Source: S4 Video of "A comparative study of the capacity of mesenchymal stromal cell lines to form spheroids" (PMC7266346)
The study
The authors put bone marrow stromal cells into a methylcellulose-based 3D culture and compare primary human mesenchymal stromal cells with two human cell lines (HS-27a, HS-5) and one mouse line (MS-5), looking at cell behaviour, aggregate size, proliferation and cell death.

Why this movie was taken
It is the MS-5 example in a set of four time-lapse movies, one per cell type. MS-5 is a mouse bone marrow stromal line that has contact inhibition in ordinary culture. 30,000 untreated cells were seeded in one U-bottomed well of a 96-well plate, in medium with 0.5% methylcellulose (Methocult SF H4236). Single greyscale view, apparently transmitted light; no fluorescent marker is mentioned, so brightness does not report a molecule. Nikon Eclipse TI-S microscope with temperature and CO2 control. The printed clock (h:min) runs from 00:00 to 23:40; the frame interval is not stated, but is about 5 min judging from the clock and frame count. Scale bar 200 µm.

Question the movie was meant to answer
How does the arrangement of MS-5 cells in the well change, if at all, during the first day after seeding, and on what timescale?

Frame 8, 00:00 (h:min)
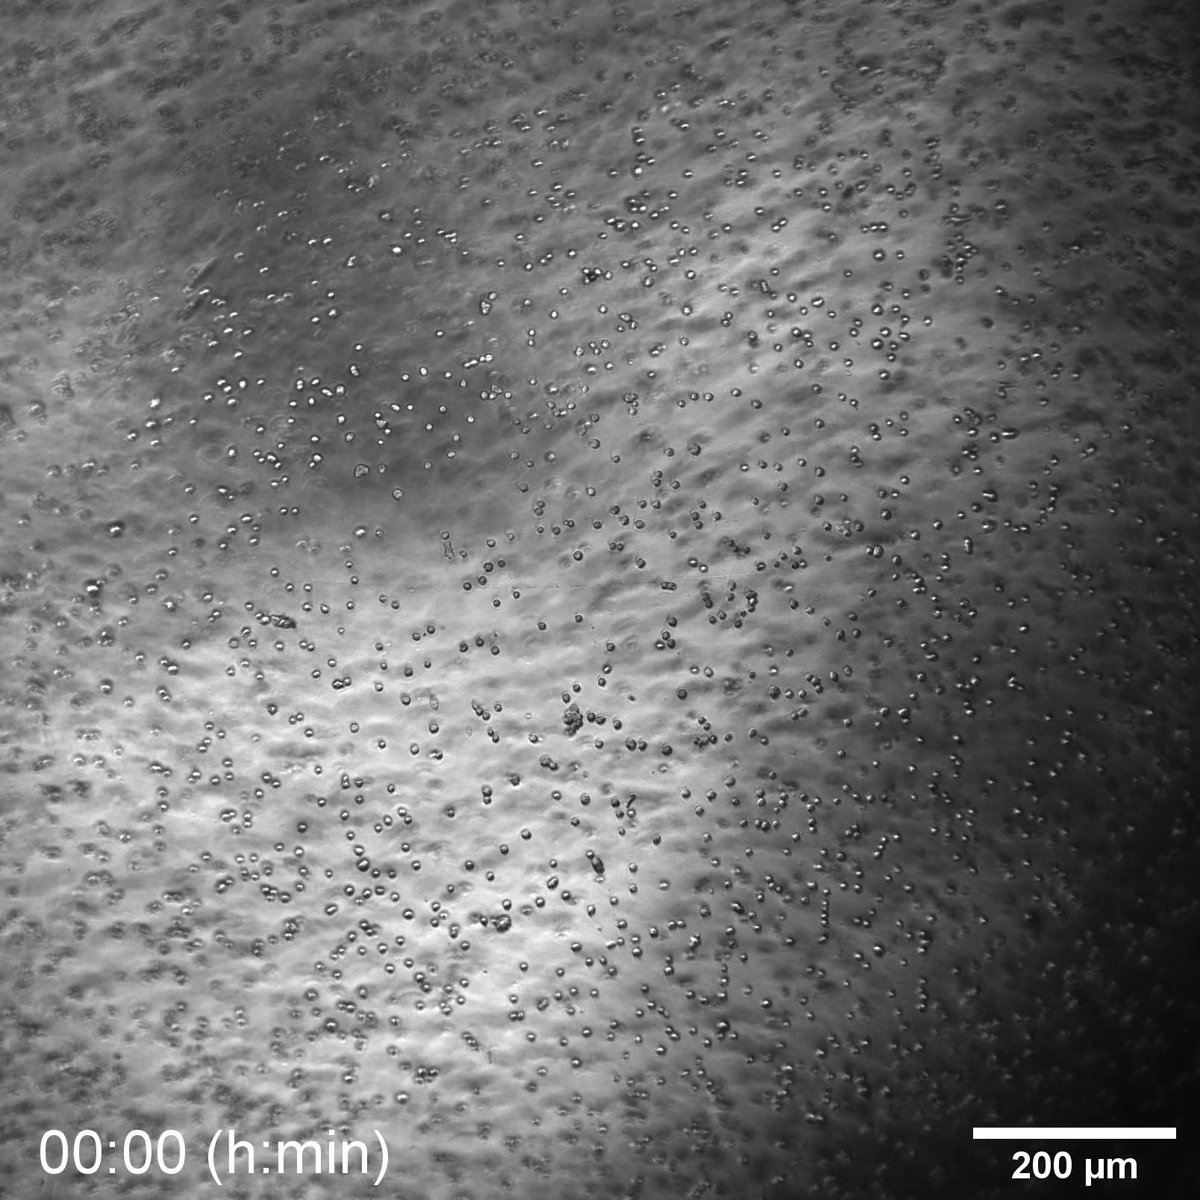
MS-5 cells are mouse bone marrow stromal cells. In the marrow such cells support blood formation, and in ordinary culture they anchor through integrins, flatten and stop dividing once crowded. Here they are suspended in methylcellulose, a viscous polymer that offers integrins no specific ligand, above a U-shaped floor where gravity tends to collect them. With little to grip, stromal cells elsewhere bind one another, typically through cadherins, and actomyosin tension then compacts the contacts into a spheroid. The movie asks whether MS-5 cells do this, and whether they gather by sinking, by crawling or by pulling on neighbours they already touch.

At this point the population is still a dispersed suspension. Nearly every cell is a separate sphere roughly 10–12 µm across with no visible protrusions, as expected of cells recently detached from their dish with their adhesions and stress fibres dismantled. Pairs and short rows are common, but chance could place cells that close, so they do not show adhesion. The few compact clumps, a few cells wide, were probably carried over from incomplete dissociation. Cells toward the margins are blurred, probably because they lie at other heights on the curved floor or within the gel, so neighbours in this view may not be touching.

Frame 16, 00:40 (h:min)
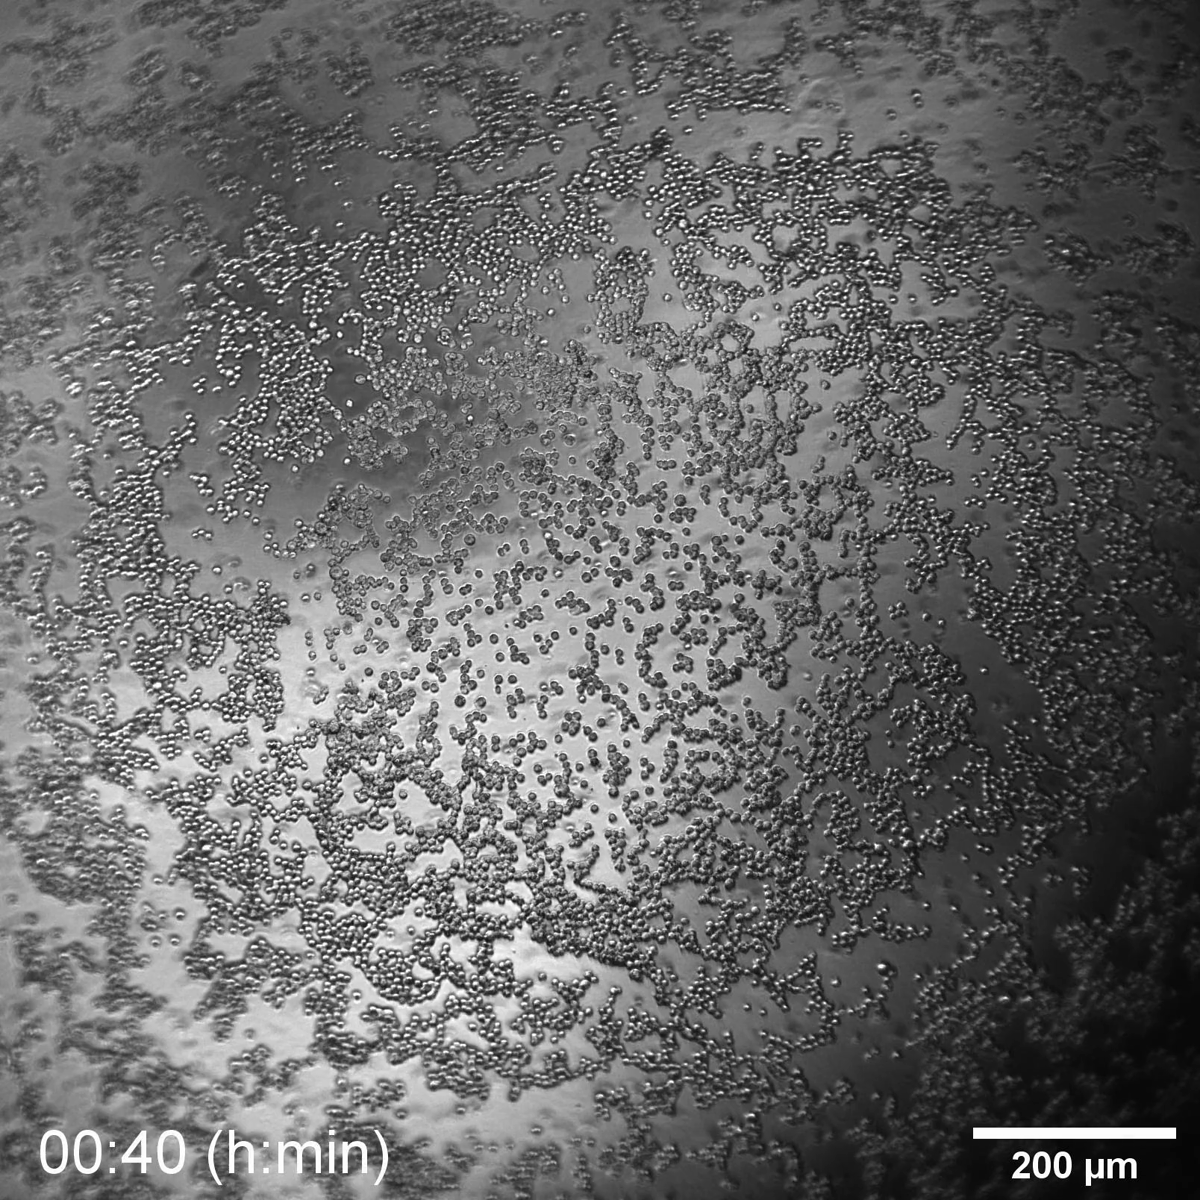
The MS-5 cells are settling out of suspension and linking up where they land, and they are already beginning to drift together. Cells lying together on the floor have multiplied several-fold, while the blurred cells that mottled the background have mostly cleared, so most of the gain came from above rather than from division or crawling. Two clumps already present at the start move some 40–60 µm toward the middle of the gathering cells in 40 min, about 1–1.5 µm/min, so slow bulk sliding probably adds to the gain.

From about 15 to 35 min, the new arrivals join into chains and then a branched, open network, densest around a central patch where singles and small groups persist. Sinking particles that stick on first contact, without rearranging, make similar patterns. Cell-surface adhesion, perhaps early cadherin bonds, probably holds the chains, though crowding alone could make some contacts. The cells remain distinct spheres with no visible spreading, so actomyosin compaction is not yet evident: this is gathering, not a spheroid.

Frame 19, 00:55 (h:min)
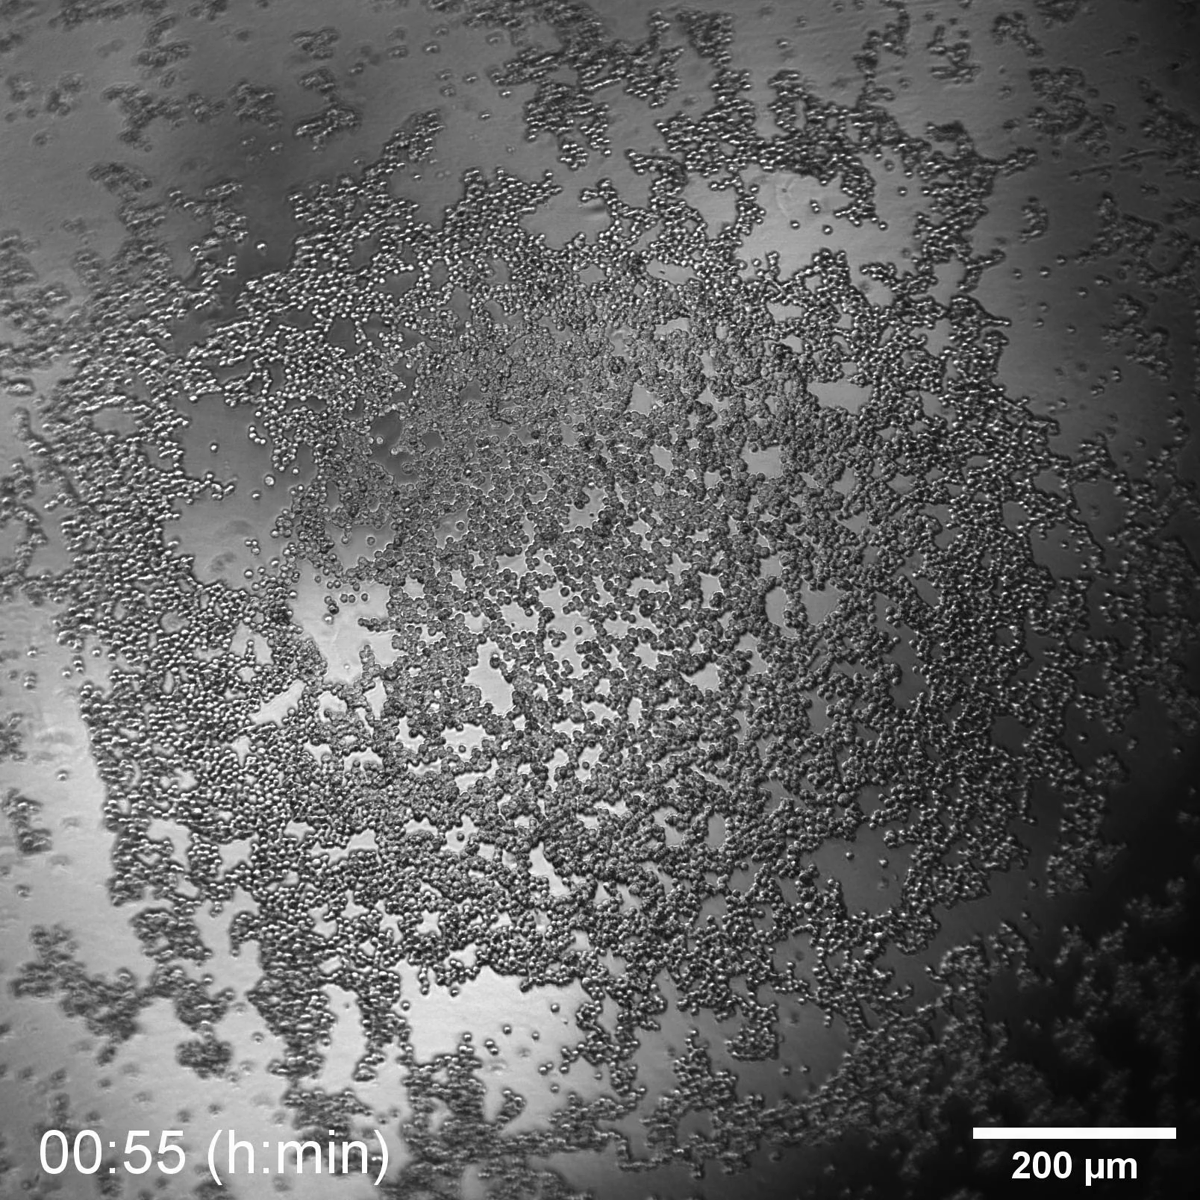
The MS-5 cells are now being carried inward together, and their open network is closing into a nearly continuous perforated sheet. Outer rafts slide toward the middle with cells keeping their neighbours, leaving cleared floor behind, while the sparse central patch fills and its gaps shrink. The slow drift seen earlier has become the dominant motion.

Outlying rafts move at roughly 5–8 µm/min, while cells near the centre hardly move; the rim's pace is faster than stromal cells usually crawl. The cells are still round without visible protrusions, and islands with no visible link to the sheet move inward too. Gravity down the curved wall, steeper farther out, therefore explains this better than crawling or actomyosin contraction, though medium flow could help. Rafts holding their shape as they travel strengthens the case for cell–cell adhesion. The denser packing is probably mostly passive crowding, not yet active compaction.

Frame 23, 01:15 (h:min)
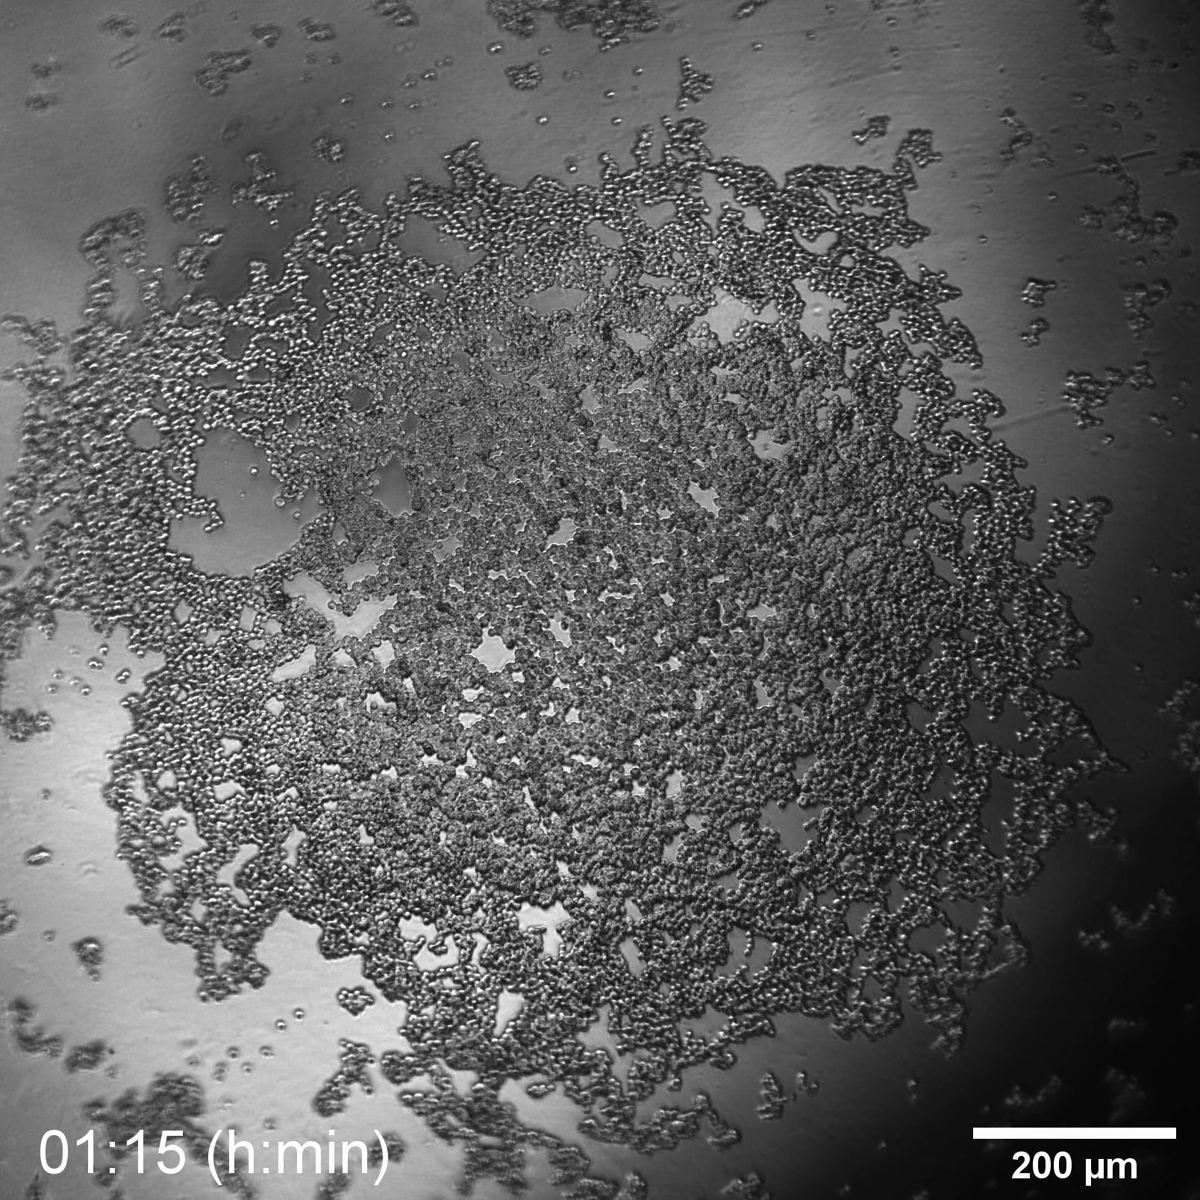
The MS-5 network is drawing in to a bounded disc, roughly 1 mm across, as outlying rafts slide down and dock on its rim. Rafts arriving from below close most of a wide opening behind the lower edge, gaps in the middle narrow or vanish, and bare floor now surrounds most of the disc. One large gap persists on the left but becomes enclosed and rounder.

Size matters to the motion: late in the interval, a small free clump near the lower edge travels about 50–60 µm in 5 min, while single cells nearby move only 10–15 µm. Larger bodies settle faster through a viscous medium, so this strengthens the case for gravity over crawling. Adhesion would then speed gathering by building heavier clumps.

Docked rafts mostly keep their chains and holes, suggesting contacts hold against the crowding. Denser, rougher areas probably contain overlapping cells. Cells remain round and distinguishable, so active compaction is still not evident.

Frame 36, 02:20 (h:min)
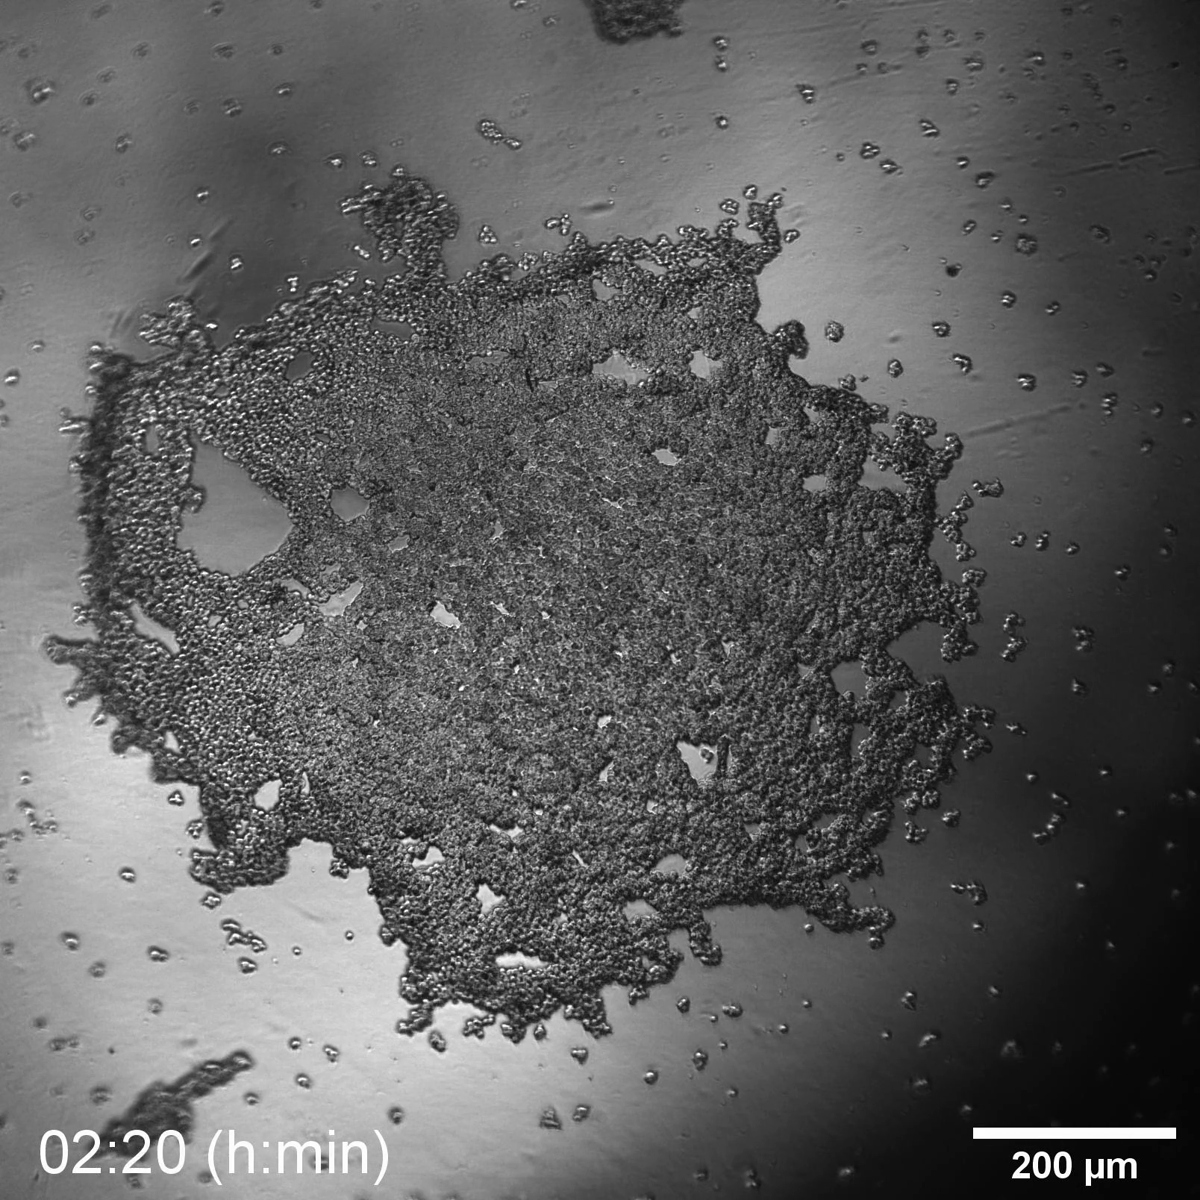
The MS-5 disc is changing from a raft collector into a cohesive sheet that now probably pulls on itself. Through about 01:45 large rafts still dock on the rim; afterward mostly single cells and small clumps remain outside, yet the disc keeps shrinking more slowly, to roughly 0.9 mm, as interior gaps close and its rim darkens, probably from cells piling up.

Gravity-driven crowding may still contribute, but two signs suggest tension carried through cell–cell contacts. The large left gap persists and becomes straight-sided and angular, as if stretched between taut edges. From about 01:35, the inner tip of a detached, elongated clump withdraws tens of micrometres away from the disc, apparently shortening the clump; sliding downslope would not do this. Actomyosin contraction is the likely cause, though unlabelled images cannot confirm it.

So size alone does not set inward speed, as I implied earlier: this clump may be snagged on the wall. Cells remain round where resolvable, and the sheet is not yet a spheroid.

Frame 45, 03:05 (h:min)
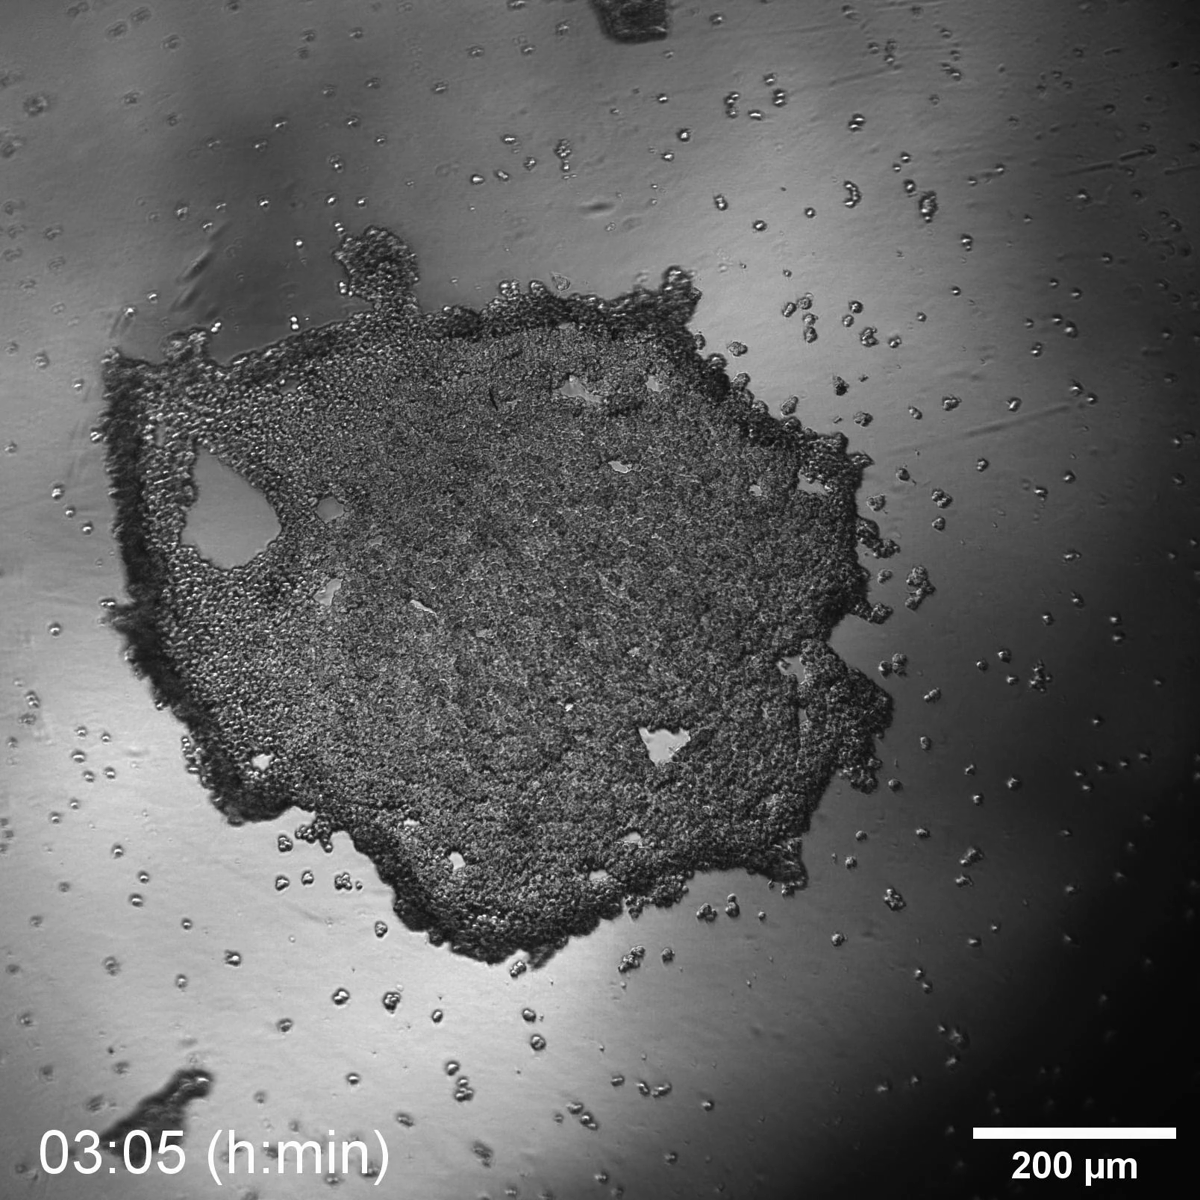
The MS-5 sheet is now contracting as one cohesive body. In 45 min it shrinks from about 0.9 to 0.78 mm across, while its ragged fringe is drawn into a smoother, darker rim, where cells are probably piling up or the edge is folding. Minimising exposed surface is how adhesive, tension-bearing cell aggregates behave elsewhere.

The retraction is uneven: the right margin moves in about 90–100 µm, the left only about 25–30 µm. Left-side cells may be pinned to the floor, or the pull may be unbalanced. Most small gaps close, but the large left gap narrows only slightly and a lower-right gap stays open with sharp corners, as if held under tension.

Gravity still delivers cells: a small free clump reaches the lower-left margin at roughly 7 µm/min, faster than the margin itself retracts. Meanwhile the detached lower-left clump's inner tip withdraws another 40–50 µm outward, which strengthens the case for actomyosin contraction. Still, this is a thickening sheet, not a spheroid.

